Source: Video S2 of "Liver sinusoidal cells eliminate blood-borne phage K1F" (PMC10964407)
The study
The authors ask what happens to the small, icosahedral, T7-like bacteriophage K1F after it enters the blood. They use injected mice and primary liver cells from mice and humans, chiefly liver sinusoidal endothelial cells (LSECs) and Kupffer cells (resident liver macrophages).

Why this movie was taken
It is the human part of the live imaging. Primary CD31/CD146+ sinusoidal cells, enriched in LSECs, were isolated from resected human liver. Cells were first given Alexa Fluor 647-labelled formaldehyde-treated serum albumin (FSA, red), a scavenger receptor ligand used to mark the endocytic compartment, for 15 min, then medium alone for 30 min. K1F labelled with Alexa Fluor 488 (green) was then added and left in the dish. Red and green signal in the same place appears yellow; the grey layer appears to be transmitted light. Single panel, confocal, 40x water lens, 37 °C. Cells were imaged before phage and then every 15 min, up to 95 min; the frames carry no clock, so the exact time of each is unsure. The scale bar is unlabelled (20 µm in the related figure).

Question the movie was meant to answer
What happens to the labelled phage in these cultures over time, and where is its signal relative to the cells and the FSA marker?

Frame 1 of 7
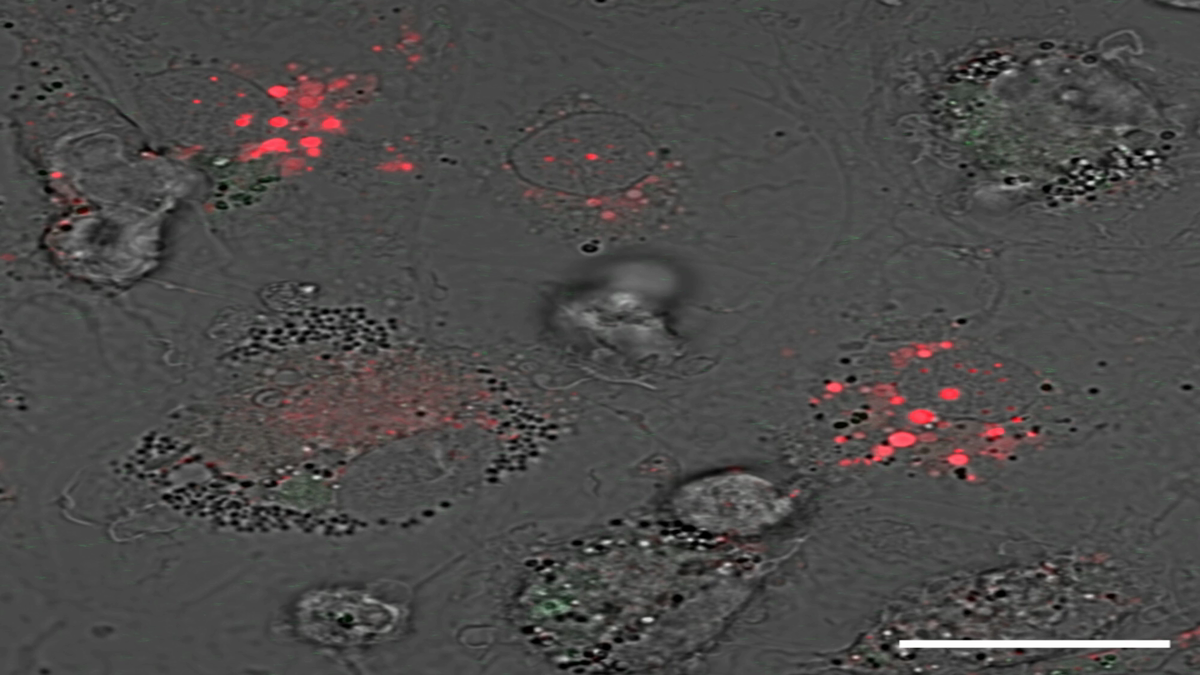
These are human liver sinusoidal cells, mostly LSECs, the scavenger endothelium that lines the sinusoids. In other work, LSECs capture modified albumins such as FSA mainly through stabilin-1 and stabilin-2, internalise them by clathrin-mediated endocytosis, and pass them through early and late endosomes to lysosomes. The experiment asks whether K1F, a roughly 60 nm particle that cannot infect these cells, is also captured, and whether it reaches compartments already holding FSA.

The endocytic pathway is already loaded, and unevenly. Two thinly spread cells hold FSA in large, bright, round vesicles clustered in the cell body, among many smaller ones, as expected if endosomes have fused and concentrated cargo during the chase. Another carries only small puncta around its nucleus, and a large granular cell shows a weak haze with fine dots. Rounded cells have little FSA. This range suggests a mixed culture, or LSECs that differ in scavenging activity. The dark, refractile spheres packed into several cells exclude FSA and are probably lipid droplets.

The phage channel shows no distinct puncta on cells or in FSA vesicles. Its faint, diffuse patches in several granular cells are probably autofluorescence, since this appears to be the pre-phage image, and they set the baseline for judging later uptake.

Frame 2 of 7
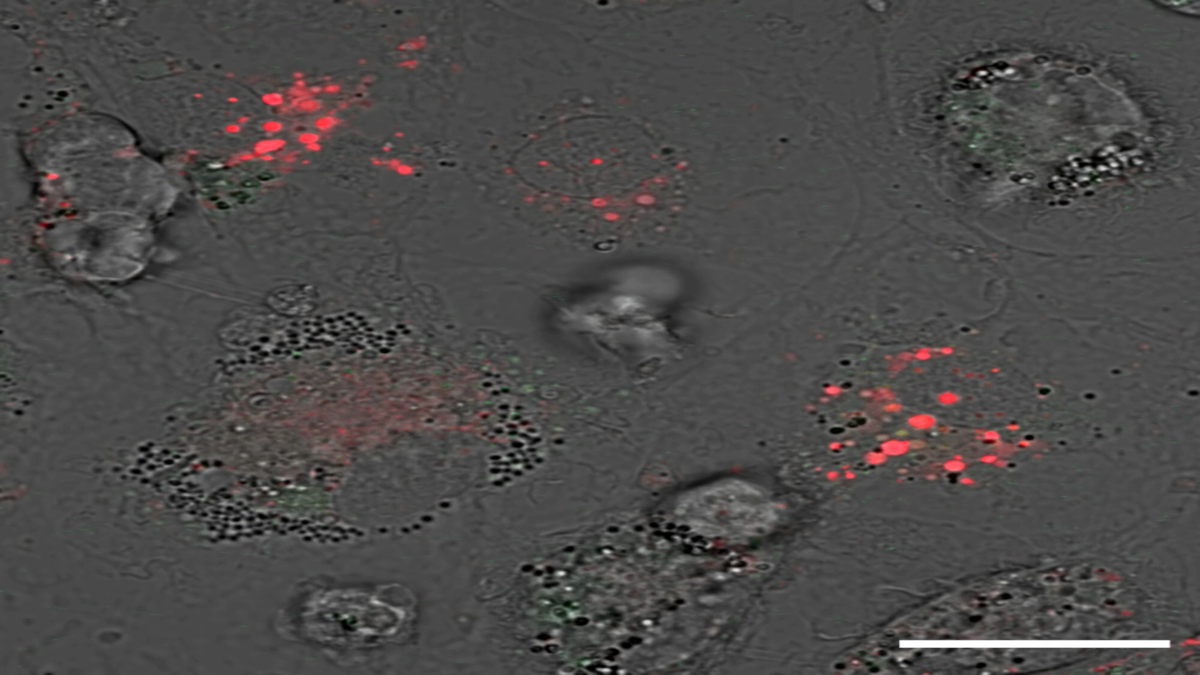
The first phage signal is now reaching the cells, and it is clearest in the FSA-rich cell beside the rounded one. Faint K1F puncta have appeared over its thin cytoplasm, and a few small or dim FSA vesicles between the large ones now carry both labels, shifting to yellow-orange. This suggests that some K1F has already been internalised and delivered to endosomes holding the earlier FSA pulse, although a particle lying above or below a vesicle could look the same at this resolution.

The largest, brightest FSA vesicles still show no obvious phage. They may be later compartments that new cargo has not yet reached, or their strong FSA signal may hide a little K1F. They have barely moved, so the older cargo is largely settled.

Sparse phage specks also lie along the edge of the large lipid-laden cell, either bound or just taken up. The diffuse patches in the granular cells match the first image, supporting autofluorescence.

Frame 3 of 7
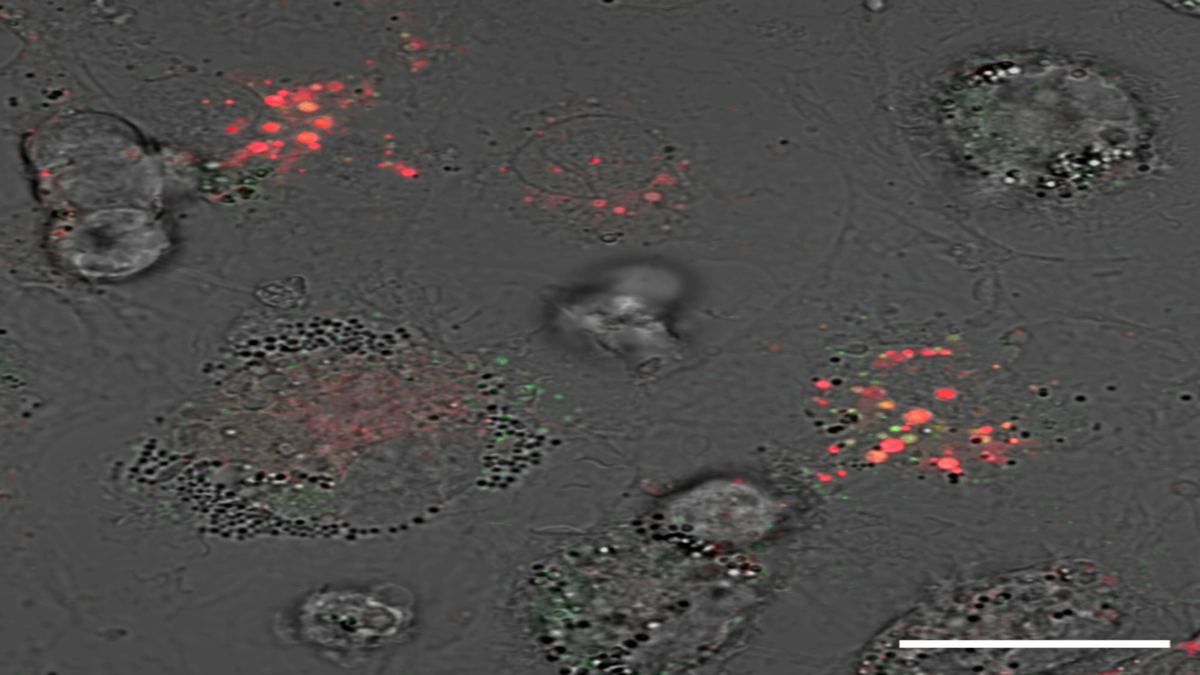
K1F is now reaching the older FSA compartments, which it had not visibly done before. In the FSA-rich cell beside the rounded one, two of the large vesicles now clearly carry phage while similar neighbours stay almost purely FSA. This supports the earlier idea that new cargo had not yet arrived. The uneven change suggests that phage-carrying endosomes fuse with, or exchange content with, individual late endosomes or lysosomes; a general rise in phage-channel background should have tinted them all.

The same cell is still taking phage in: K1F-only puncta and vesicles rich in phage but poor in FSA have brightened between the large vesicles, probably as earlier stages of the route. A few vesicles in the other FSA-rich cell also begin to gain phage.

The lipid-laden cell has roughly doubled its phage puncta, but about two thirds lie outside its central FSA haze, mostly toward its edge, so many may be surface-bound or in early endosomes. The FSA-poor granular cell adjoining the rounded one now shows its first few phage specks along its margin, so visible phage association does not require a large FSA store. The other granular cell keeps only the weak signal it had before phage.

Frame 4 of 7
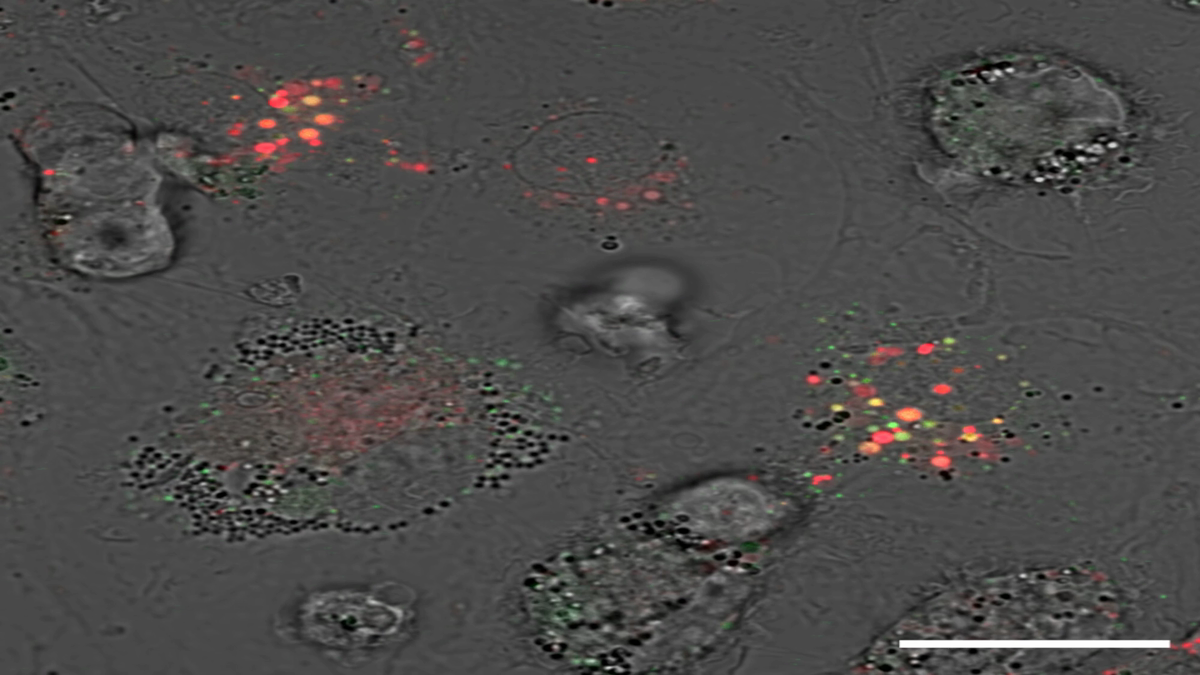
Both FSA-rich cells are now moving K1F further into their endocytic pathway while still taking more in. In the cell beside the rounded one, a medium vesicle that was orange has turned yellow, so its phage content has risen relative to FSA. K1F-only puncta have multiplied toward the cell's margin, probably newly formed endosomes. The other FSA-rich cell is catching up: several of its large vesicles are now orange to yellow-orange. Delivery remains selective, since neighbouring large vesicles in both cells still look almost purely FSA.

The older compartments are also less static than they first seemed. A short row of FSA vesicles is now mainly one rounder body beside a dim cluster, through fusion or through some vesicles leaving the focal plane.

The cell with perinuclear FSA puncta shows almost no phage, so holding FSA does not by itself predict visible K1F uptake. The lipid-laden cell gains a few more phage puncta, still mostly peripheral and separate from its FSA haze.

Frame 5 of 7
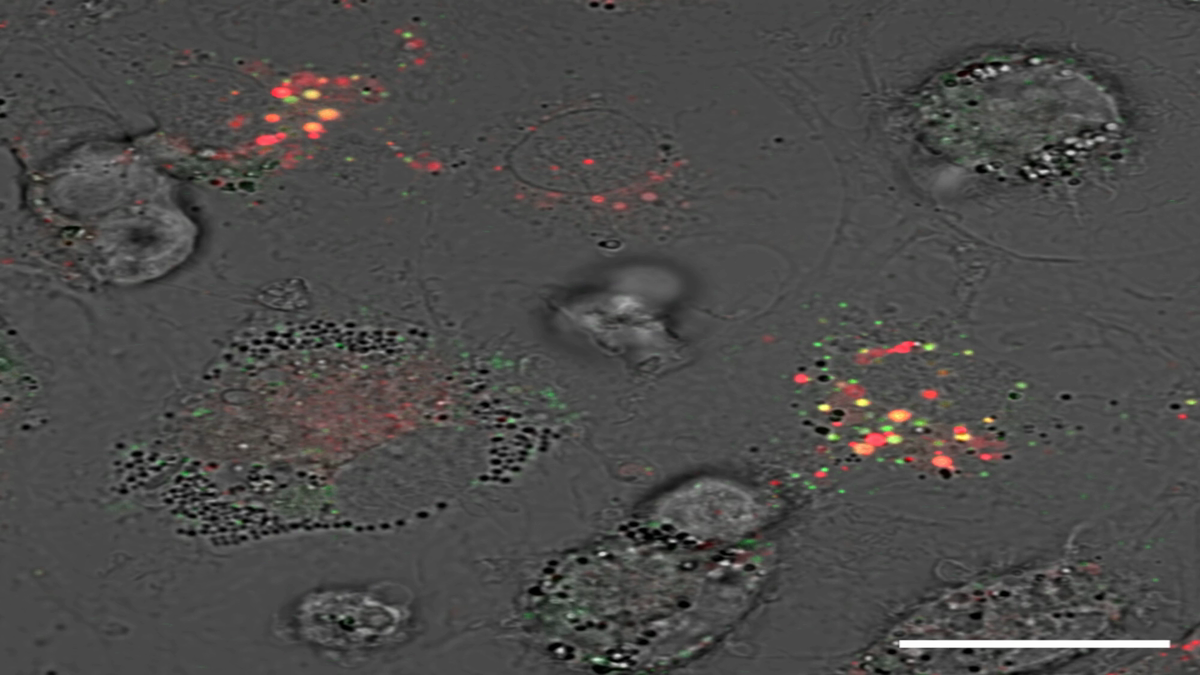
The second FSA-rich cell, slower at first, is now adding K1F to the same older compartments that had begun to receive it. Several large vesicles keep their positions but move from orange toward yellow, and a dim neighbour has become a distinct yellow-green body. Adjacent vesicles remain almost purely FSA, so general FSA bleaching is unlikely to explain the shift. Repeated fusion or content exchange with phage-carrying endosomes probably does. The dye marks phage protein, so this cannot show whether the capsids are intact.

The faster FSA-rich cell still has both stages at once: more K1F-rich puncta around its margin, and yellow vesicles deeper among the FSA bodies. There, a round FSA vesicle and its irregular neighbour have become one elongated structure, through fusion or tubulation.

The lipid-laden cell has gathered more phage at its edge and among its droplets, still largely apart from its FSA haze. The cell with perinuclear FSA remains nearly phage-free, strengthening the case for real differences between cells.

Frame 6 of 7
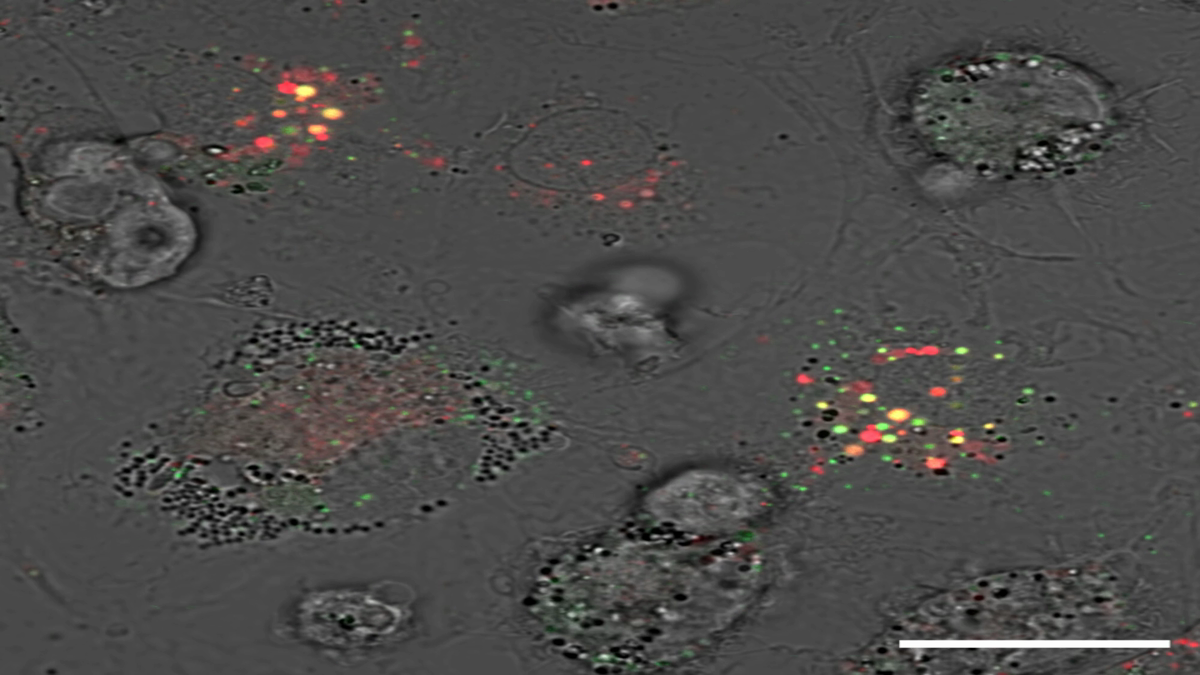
The faster FSA-rich cell is now filling the phage carriers it already has. Several phage-rich, FSA-poor vesicles among the big FSA bodies have become rounder and brighter, while the cell's phage puncta stay about as numerous as before. Continued delivery into existing vesicles would explain this; small endosomes may also be fusing while new ones replace them, and a slight focus change could sharpen some. Delivery to older compartments also continues: the large central vesicle that already held both labels has gained K1F while its FSA holds steady, whereas the big FSA vesicle nearby still shows almost none. Small K1F puncta persist around the margin, so uptake has probably not stopped.

The elongated structure in this cell now looks like a row of beads, so the earlier fusion may have been only tethering, or a tubule that has since constricted.

In the other FSA-rich cell, two large vesicles have become strongly double-labelled, one of them touching an FSA-only neighbour. The lipid-laden cell now has a few brighter phage puncta further inward, within its FSA haze and over the nuclear region, suggesting slower internalisation, although puncta on the surface above would look the same. The cell with perinuclear FSA still takes up almost no visible phage.

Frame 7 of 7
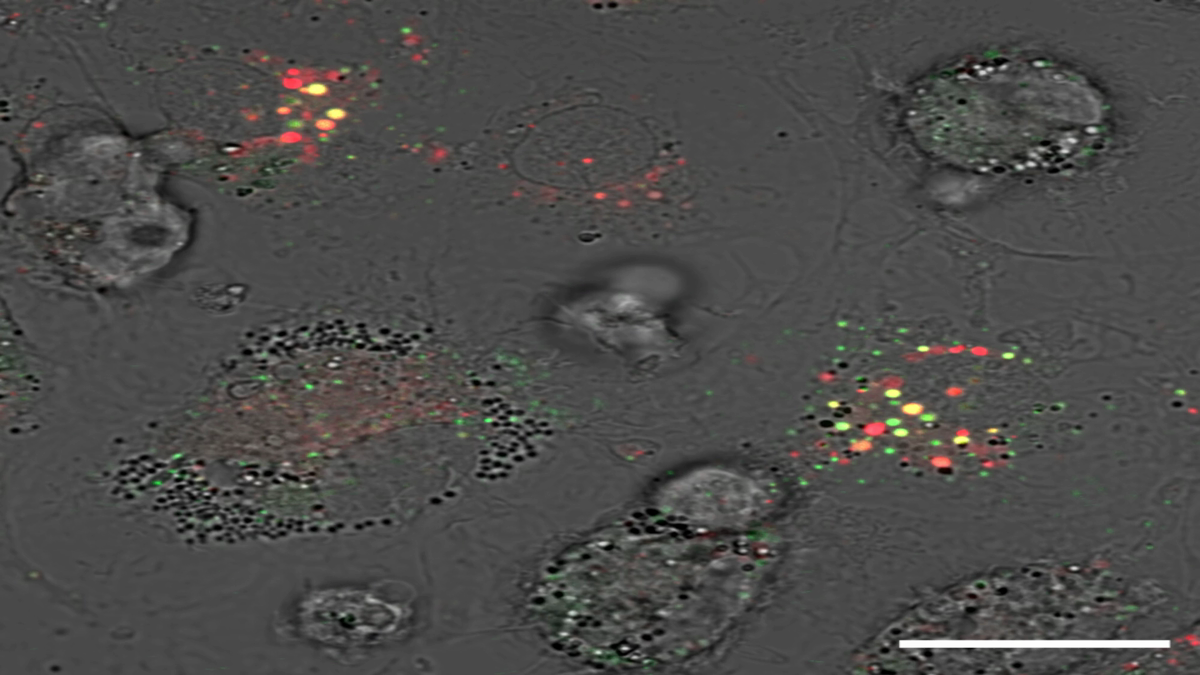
By the last image, the faster FSA-rich cell is still loading phage compartments at several stages. The large central vesicle gains more K1F while its FSA holds steady, some dimmer phage-only vesicles deeper in the cell have brightened, and small K1F puncta at the margin are at least as numerous as before. The brightest phage-rich, FSA-poor vesicles change little, but they are at the display limit, so further filling could be hidden. They keep their arrangement beside the big, nearly pure FSA body without visibly merging, so proximity alone does not bring fusion; they may be less mature endosomes, or the FSA body may no longer readily accept cargo.

The beaded FSA row has opened into separate bodies, favouring tethered vesicles or a divided tubule over lasting fusion.

In the other FSA-rich cell, FSA vesicles have rearranged, but the double-labelled pair remains and small K1F puncta sit beside outlying FSA vesicles. The lipid-laden cell's phage is still mostly outside its FSA haze, yet more bright puncta lie within it and a few now coincide with FSA spots, a first hint of overlap there. The perinuclear-FSA cell shows a single faint punctum beside its FSA vesicles and otherwise remains phage-free.

Overall, K1F partly reaches older FSA compartments, in selected cells and vesicles. Its signal persists, but signal alone cannot reveal whether phage is intact or degraded.

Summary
Sinusoidal scavenger cells take particles into endosomes and pass them toward late endosomes and lysosomes. FSA was given first, so it marks older compartments that later phage cargo may reach. Times are approximate, assuming 15-min steps ending at 95 min. Before phage (frame 1), two cells held FSA in large vesicles and no distinct K1F puncta were seen in them. By about 20 min (frame 2), faint K1F puncta and a few small double-labelled vesicles had appeared in the faster FSA-rich cell. By 35 min (frame 3), some of its large FSA vesicles had gained K1F, and the second FSA-rich cell was beginning to follow. From 50 to 95 min (frames 4–7), selected vesicles grew richer in K1F while neighbours stayed almost purely FSA. K1F-only puncta persisted near the margin. Phage-rich vesicles became larger and brighter while puncta in the faster cell did not become fewer, so continued delivery fits at least as well as fusion among carriers. The lipid-laden cell accumulated scattered phage puncta, mostly apart from its FSA haze, and the FSA-poor granular cell adjoining the rounded one gained a few at its margin.

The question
The movie answers the question partly. K1F signal accumulates with particular cells, and in the two FSA-rich cells it increasingly coincides with some FSA vesicles. Compared with frame 1, overlap is evident in frames 3–4 and strongest in frames 6–7. At the end only about a third of phage puncta in these two cells lie on clear FSA signal, and many FSA vesicles gain little phage, so colocalisation is partial. The timing resembles phage T4 in rat LSECs, first seen with FSA after about 25 min (PMC6972739). Repeated, increasing overlap in vesicles whose FSA stays steady favours internalisation over chance superposition, but single planes cannot prove it for each punctum. The movie does not identify the receptor, confirm cell types, show whether vesicles are lysosomes, or distinguish intact phage from degraded, dye-bearing protein. In other human endothelial cells, K1F meets Rab7 and cathepsin L (PMC7264188).

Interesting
1. The cell with perinuclear FSA stays nearly phage-free, with one faint punctum in frame 7, while an FSA-poor granular cell gains several. FSA and K1F capture may depend on different receptors; in rat LSECs, excess FSA did not reduce T4 binding (PMC6972739). Alternatively, the perinuclear-FSA cell may have lost activity after the pulse. The difference is clear, but in few cells. Test: give FSA and K1F together, then stain for stabilins and for LSEC and macrophage markers.

2. Adjacent vesicles in one cell differ persistently: a large FSA body remains almost phage-free beside phage-rich vesicles (frames 4–7). Some older compartments may no longer accept cargo. I am confident of the pattern, less so of the cause. Test: fast 3D imaging with Rab5, Rab7, LAMP1 and pH or protease reporters.

3. The lipid-laden cell gathers K1F around its droplets, with brighter puncta further inward in frames 6–7 and a first few coinciding with FSA spots in frame 7. It may be another cell type, or a lipid-loaded LSEC with slower trafficking. Confidence is moderate for accumulation, low for internalisation. Test: lipid and identity markers, surface-phage quenching, and uptake at 4 °C.

